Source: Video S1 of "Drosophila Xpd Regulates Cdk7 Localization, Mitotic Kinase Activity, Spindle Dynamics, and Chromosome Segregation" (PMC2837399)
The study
The authors make Drosophila embryos that lack the maternally supplied protein Xpd, at a stage when embryonic transcription is not needed, and ask whether Xpd has a role in the early nuclear division cycles. At this stage the embryo is a syncytium: nuclei divide in a shared cytoplasm.

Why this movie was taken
It is the control, captioned wild-type, for a matching movie of embryos lacking Xpd. The related figure describes controls as embryos from mothers with a functional xpd gene; the exact genotype is not given in the caption. Green is G147, a gene-trap line in which GFP is fused to a microtubule-associated protein and marks the mitotic spindle. DNA is not labelled. Single-panel live confocal movie; one embryo is fully in view and another partly, at lower right. The printed clock runs from 0 to 2760 s (46 min; the first frame's clock is in Ks). The methods give 30 s between images; how this maps onto the file's frames is unsure. No scale bar is visible, and the caption does not state which end is anterior.

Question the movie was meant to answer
How does the microtubule signal change over time, and how does its timing compare between different regions of the embryo?

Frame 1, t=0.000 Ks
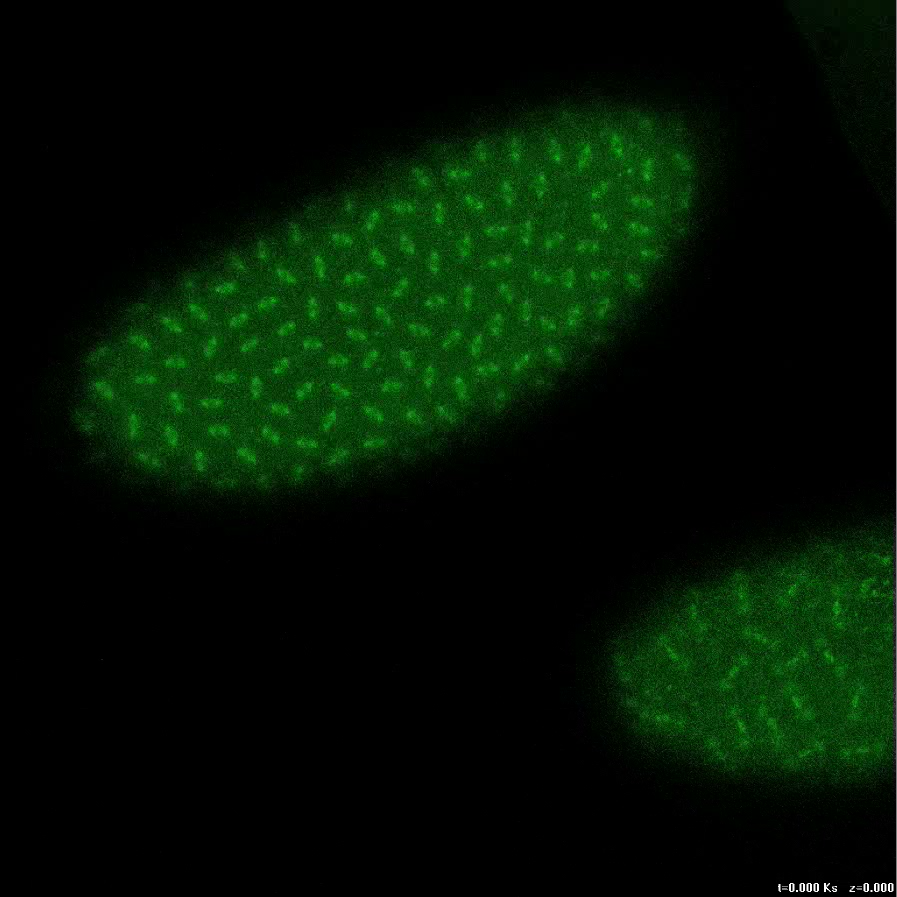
These are syncytial Drosophila embryos, in which nuclei share one cytoplasm just beneath the surface and divide without cytokinesis. Each nucleus builds its own spindle from a common maternal pool of tubulin and regulators. In other work, the cycles run as rapid alternations of S phase and mitosis driven by Cdk1 activity, and mitosis sweeps in from near the two poles as waves that keep neighbouring nuclei nearly synchronous (PMC3813724). G147 reports where microtubules gather, so spindles should appear and dissolve with each division. This control sets the normal spindle form and timing across the embryo against which loss of maternal Xpd, a TFIIH helicase subunit also linked to the Cdk-activating kinase, can be judged.

The complete embryo is in mitosis throughout: short, stubby, two-lobed spindles lie evenly spaced and parallel to the surface, pointing in many directions. The two brighter lobes are probably microtubules at separated poles, flanking the unlabelled chromosomes, as in prometaphase. No clear difference in phase separates the two ends yet. About 125 spindles on the visible face make this probably the mitosis of cycle 10.

The neighbouring embryo is sparser and further on. Each of its figures has a short bright bar between two diffuse patches, as in telophase, when a midzone bundle remains between reforming daughter arrays. The two embryos therefore keep independent clocks, while nuclei within each share one.

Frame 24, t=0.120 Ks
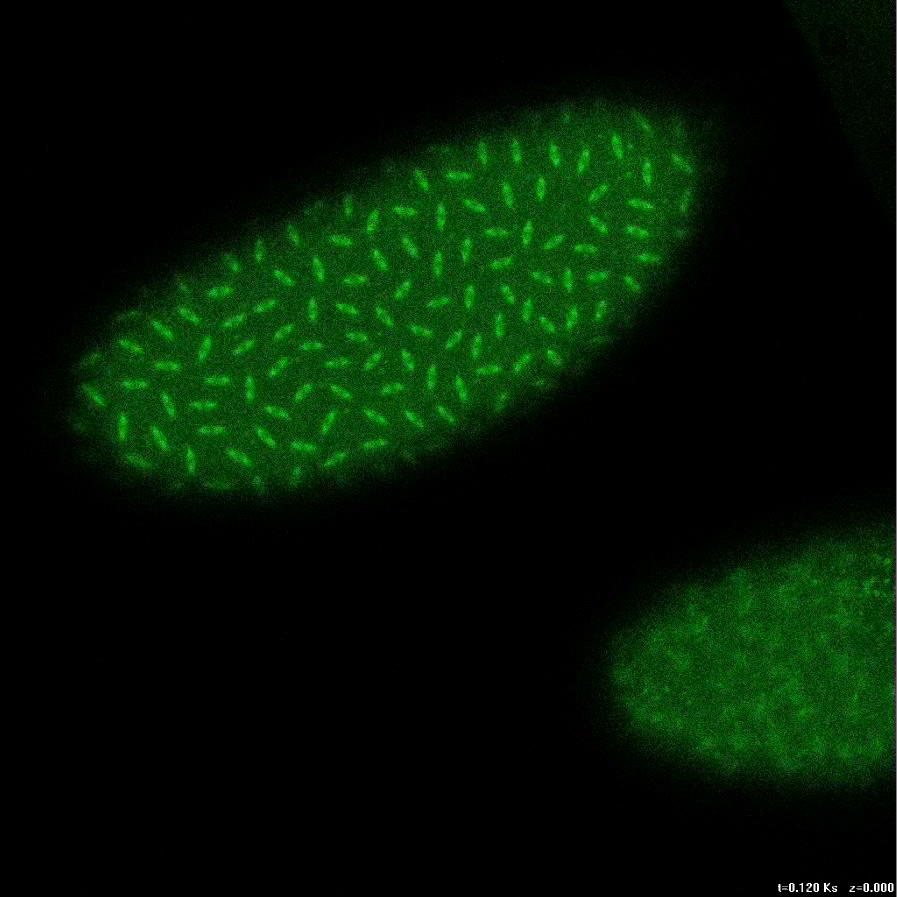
The nuclei of the complete embryo mature their spindles without dividing. Each stubby, two-lobed body becomes a longer, narrower, tapered spindle on nearly the same axis, gaining only about 12% in length over these two minutes, and gradually rather than in one step. This is prometaphase settling into metaphase. With high Cdk1 activity, microtubules from the poles and around the chromosomes probably gather into the fusiform array. The spindles also brighten, but so does the neighbouring embryo as it leaves mitosis, so brightness alone does not show that more G147 is being recruited.

The change is not quite uniform. By the end, spindles at the left-hand pole are roughly a fifth longer than those between the middle and the right-hand end, and spindles at the right-hand tip about a tenth longer, so nuclei near both poles probably lead slightly.

The neighbouring embryo loses its midzone bars over about 90 s, leaving diffuse, patchy G147. This fits the end of mitotic exit, with falling Cdk1 letting the last bundles disassemble, though daughter nuclei cannot be seen without a DNA label.

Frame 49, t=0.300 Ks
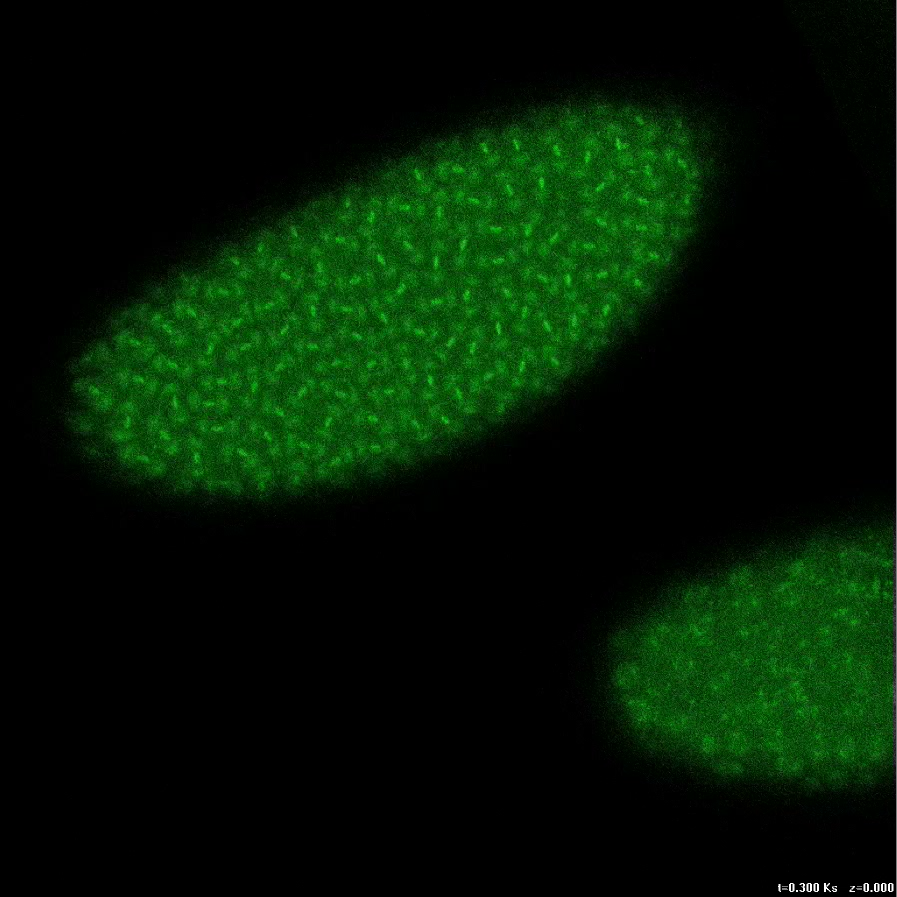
The nuclei of the complete embryo have left mitosis. Metaphase spindles begin to lengthen within the first half-minute, become straight, even-width rods about 40% longer by 0.210 Ks, and then come apart. This is anaphase followed by telophase: cyclin destruction probably lowers Cdk1 activity, while sliding antiparallel microtubules help push the poles apart. Each spindle now leaves a short bright G147 bar on its old axis, a midzone remnant, flanked by diffuse patches where microtubules probably surround the unlabelled daughter nuclei.

Exit is not quite simultaneous. Nuclei near the left-hand pole start to elongate by about 0.150 Ks, and at 0.210 Ks nuclei at both ends already have rod-shaped anaphase spindles, while a region between the middle and the right-hand end still holds shorter, tapered ones. It catches up about 30 s later, which supports the earlier hint of a polar lead and suggests a mitotic wave.

In the neighbouring embryo, G147 gathers into discrete rounded spots, probably interphase microtubules around centrosomes and daughter nuclei.

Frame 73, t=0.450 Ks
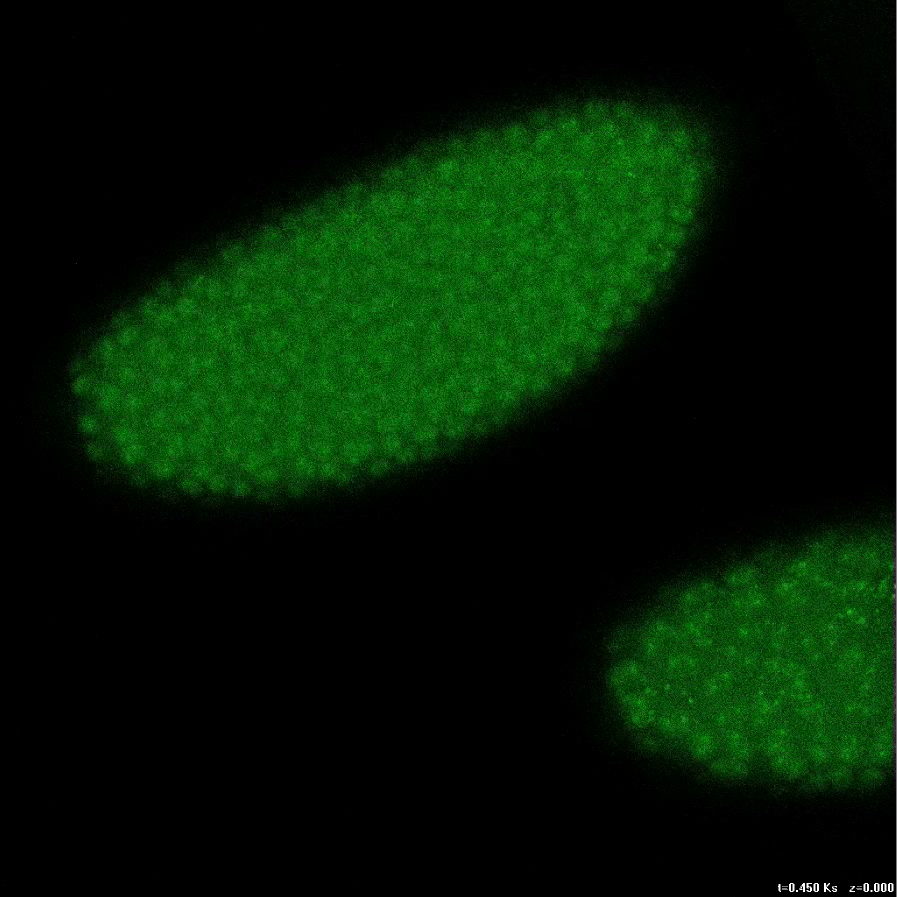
The complete embryo has finished mitotic exit and entered interphase. Its midzone remnants, the last bundled antiparallel microtubules of the old spindles, fade over about two minutes, and G147 spreads into a soft, nearly even signal. With Cdk1 activity probably low, the bundles come apart and return tubulin to the shared pool, while centrosomes organise looser arrays around the daughter nuclei. These arrays form closely packed, rounded domains, clearest along the embryo's edge, where they are seen side-on. DNA replication probably occupies this phase, but nothing here reports it.

The remnants are already weaker toward the left-hand end at the start, and the last bright ones lie between the middle and the right-hand end, at about 0.390 Ks. This is the region that entered anaphase late, so its delay carried through telophase.

In the neighbouring embryo, still in interphase, the rounded domains sharpen and small bright points appear, perhaps centrosomes gathering microtubules before the next mitosis. No spindles are visible yet.

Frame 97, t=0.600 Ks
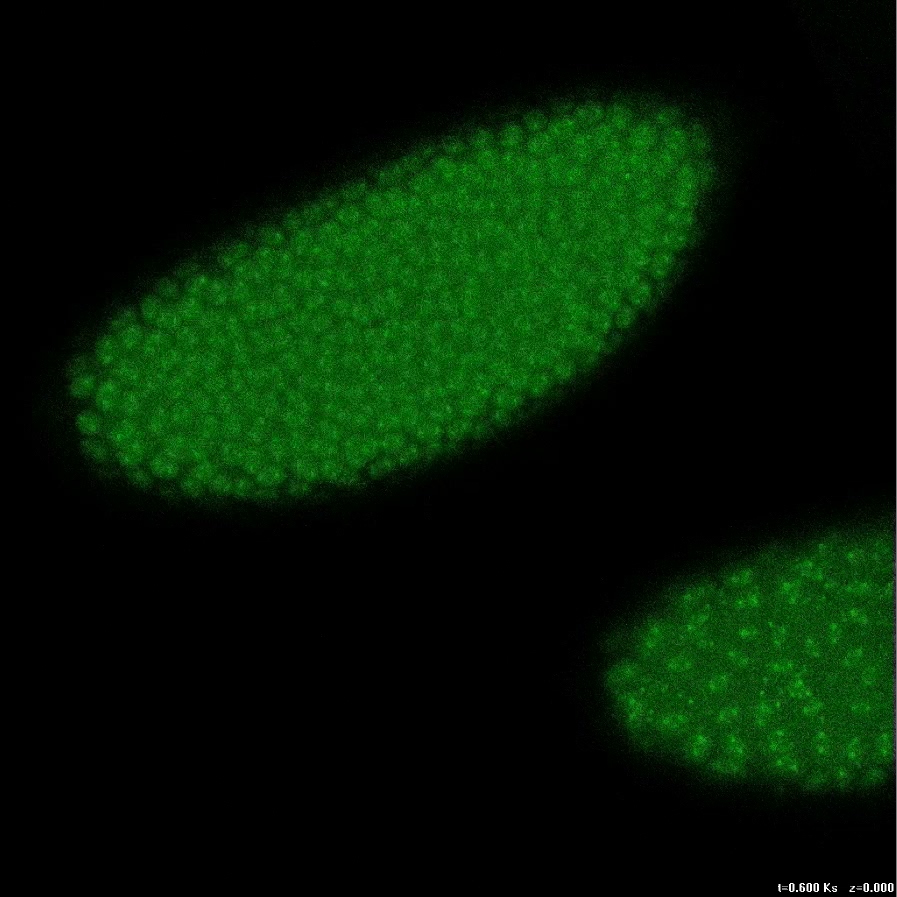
The complete embryo is still in interphase, and its cortex is becoming more clearly divided into one domain per nucleus. Over about two and a half minutes, the soft G147 patches become rounder and better separated, with dark clefts along the embryo's edge giving them a budded outline. In other work, centrosomes organise microtubules and an actin cap over each nucleus, raising such a bud; that probably happens here, though actin is unlabelled. No spindles appear. The domains look clearest at the left-hand end and the edges, but surface curvature could account for this, so it is weak evidence of a phase lead. One small bright point near the right-hand end keeps its place between the domains; it may be a centrosome without a nucleus.

The neighbouring embryo is entering its next mitosis. Its G147 points change little until about 0.570 Ks, then within the last half-minute brighten and gather into compact clusters, many paired or two-lobed, against a dimmer cytoplasm. Rising Cdk1 activity is probably driving microtubules to concentrate around separated centrosomes, as in late prophase or early prometaphase. Between them, a tight group of small points near the middle of its visible face also becomes clear.

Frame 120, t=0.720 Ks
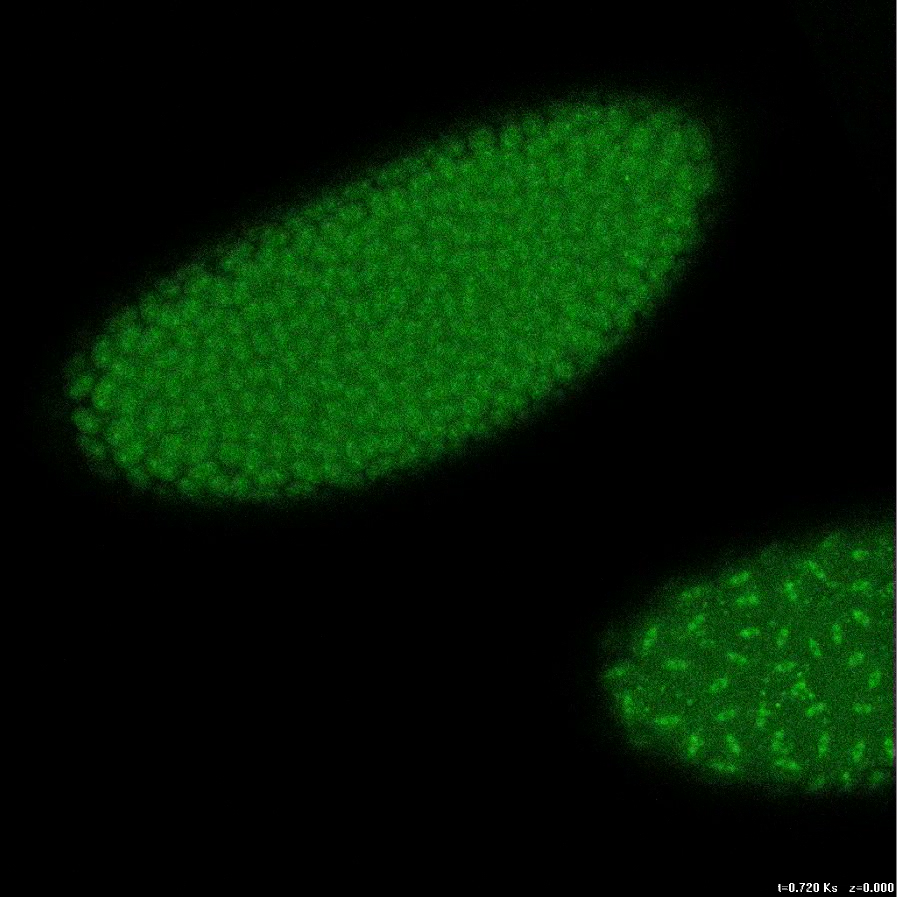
The neighbouring embryo has built its mitotic spindles. In about the first minute, its paired clusters of G147 join into short two-lobed bodies; these then sharpen into compact, brighter spindles while the cytoplasm between them darkens. High Cdk1 activity probably favours dynamic microtubules, which motors and chromosomes focus into bipolar arrays. Change slows in the last half-minute, consistent with late prometaphase or early metaphase; no spindle has clearly separated into anaphase. The embryo was in telophase when the movie began, so a full cycle takes longer than twelve minutes.

The group of small bright points among these spindles stays punctate. They may be free centrosomes left after nuclei sank inward, but without centrosome or DNA markers this is a guess.

The complete embryo remains in interphase. Its domains become softer and many look oval rather than round, especially at the left-hand end, perhaps as paired centrosomes move apart and stretch each array. No clear phase difference separates its ends.

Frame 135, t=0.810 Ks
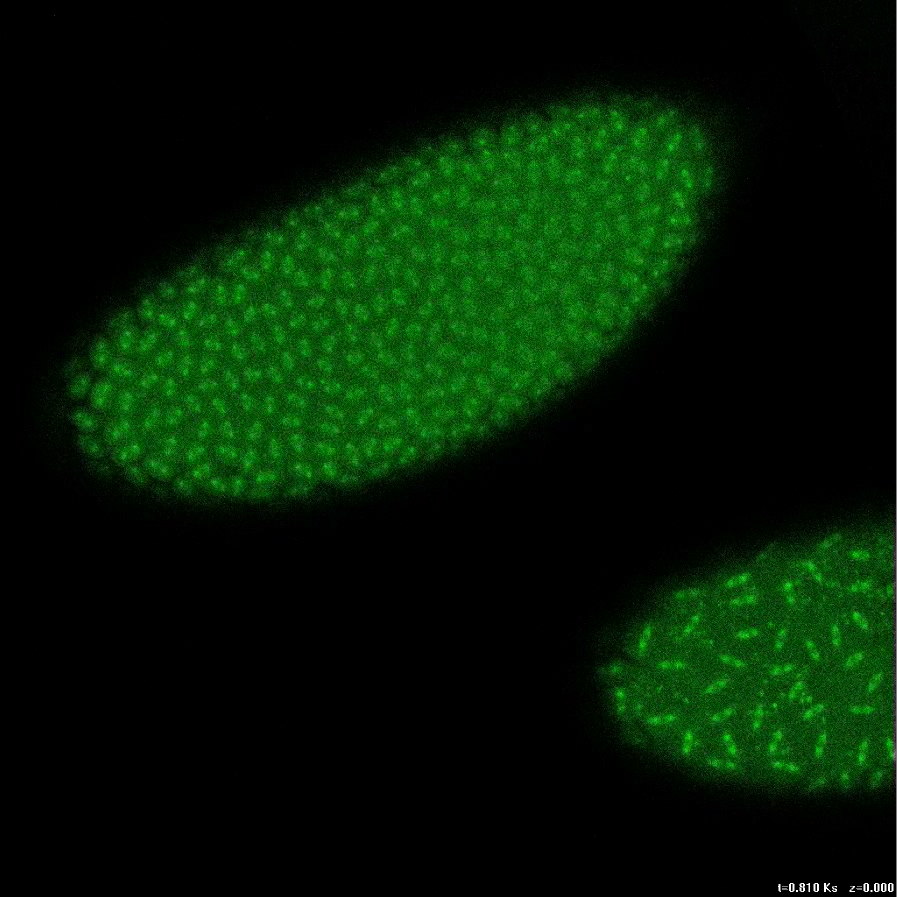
The complete embryo is leaving interphase and entering its next mitosis. G147 changes little for the first half-minute, then over about a minute draws out of the soft domains into a small bright cluster beside each nucleus, many paired or two-lobed, as cytoplasm between them dims. Rising Cdk1 activity probably shortens interphase microtubules and increases nucleation at separated centrosomes, as in late prophase; no spindle has formed yet. These clusters have not reached the two-lobed bodies seen at the start, so one cycle here takes at least about fourteen minutes.

Entry is not uniform: clusters are sharpest in the left half and at the right-hand tip, while nuclei between the middle and the right-hand end stay more diffuse. That region also lagged at anaphase, so its delay has probably carried through interphase, strengthening the case for mitotic waves starting near both poles.

The neighbouring embryo's spindles lengthen and narrow slightly without separating, consistent with metaphase moving toward anaphase. The punctate group persists among them.

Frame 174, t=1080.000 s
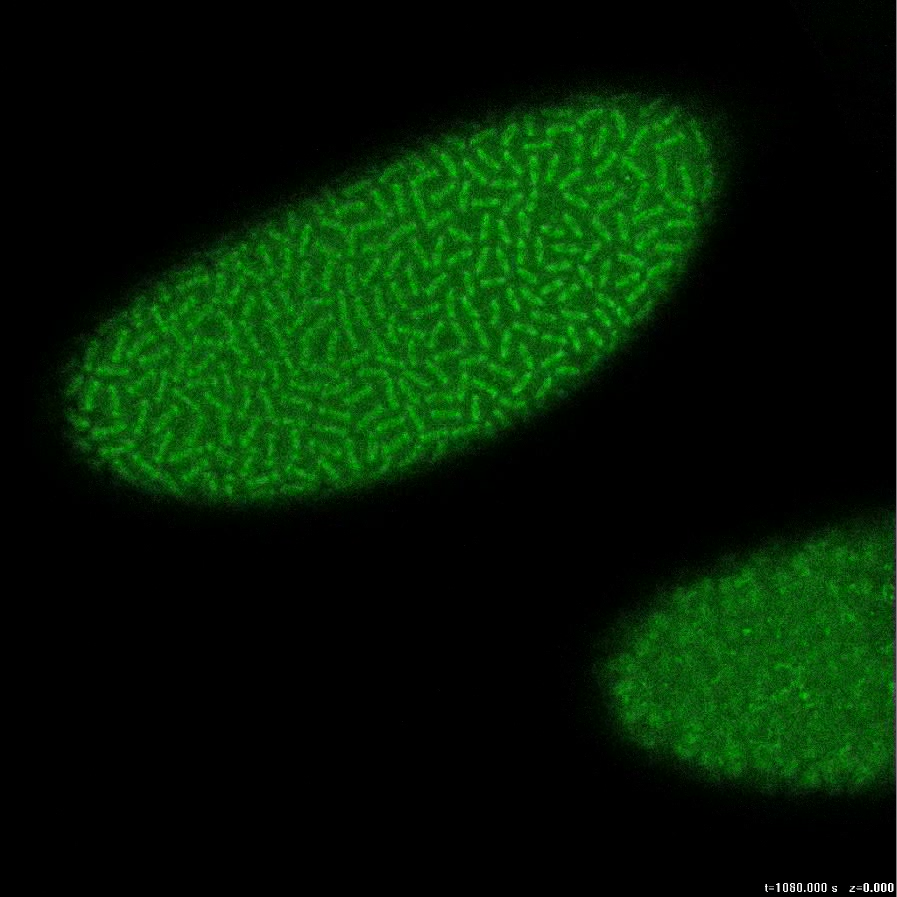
The complete embryo carries its nuclei through most of a second mitosis. Paired clusters join into two-lobed bodies within about a minute, sharpen into tapered metaphase spindles by 0.960 Ks, then lengthen from about 990 to 1020 s into even-width rods. About 236 spindles now occupy the face that held about 125, and at metaphase they are roughly a quarter shorter. As before, falling Cdk1 activity probably allows anaphase, with midzone sliding pushing the poles apart. The rods now nearly touch their neighbours without visibly fusing; in other work, actin-lined furrows keep crowded spindles separate.

Phase again varies: the late region between the middle and the right-hand end reaches each step of entry about 55 s after the leading nuclei, and still holds shorter, brighter spindles while the left half has longer, dimmer rods. The pattern therefore repeats across cycles.

The neighbouring embryo's spindles elongate by about 0.900 Ks, leave midzone bars by about 0.990 Ks, and dissolve into diffuse interphase G147. Those bars match its state at the start, so its cycle lasts between sixteen and seventeen minutes. Several bright points outlast its spindles, consistent with free centrosomes.

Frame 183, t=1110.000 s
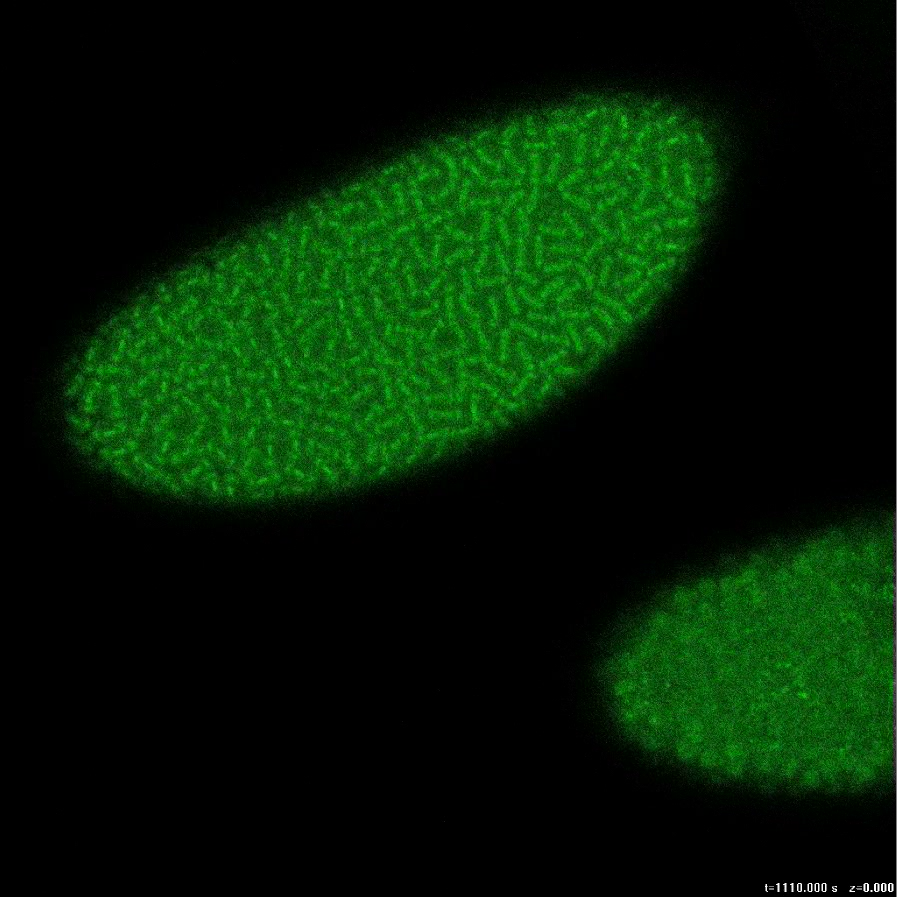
The complete embryo's nuclei are completing anaphase in a wave, passing into telophase first in the left half. Within one 30 s step, the rods there lose G147 along most of their length and keep a short bright bar on the old axis, probably the overlapping antiparallel midzone between separating daughter nuclei. The surrounding cytoplasm looks more even, fitting microtubule disassembly near the poles as Cdk1 activity falls. Similar bars appear at the right-hand tip.

Between the middle and that end, the spindles have only now lengthened into even-width rods, resembling the left half 30 s ago. Averaged over this mitotic exit, the lag is about 50 s, against about 30 s at the previous one, so the delay may have grown a little, though the difference is smaller than one sampling step.

The neighbouring embryo stays in interphase, with budded domains at its edge. Its midzone bars have faded, while the compact group of points near the middle of its visible face remains, so that group is not simply spindle remnants.

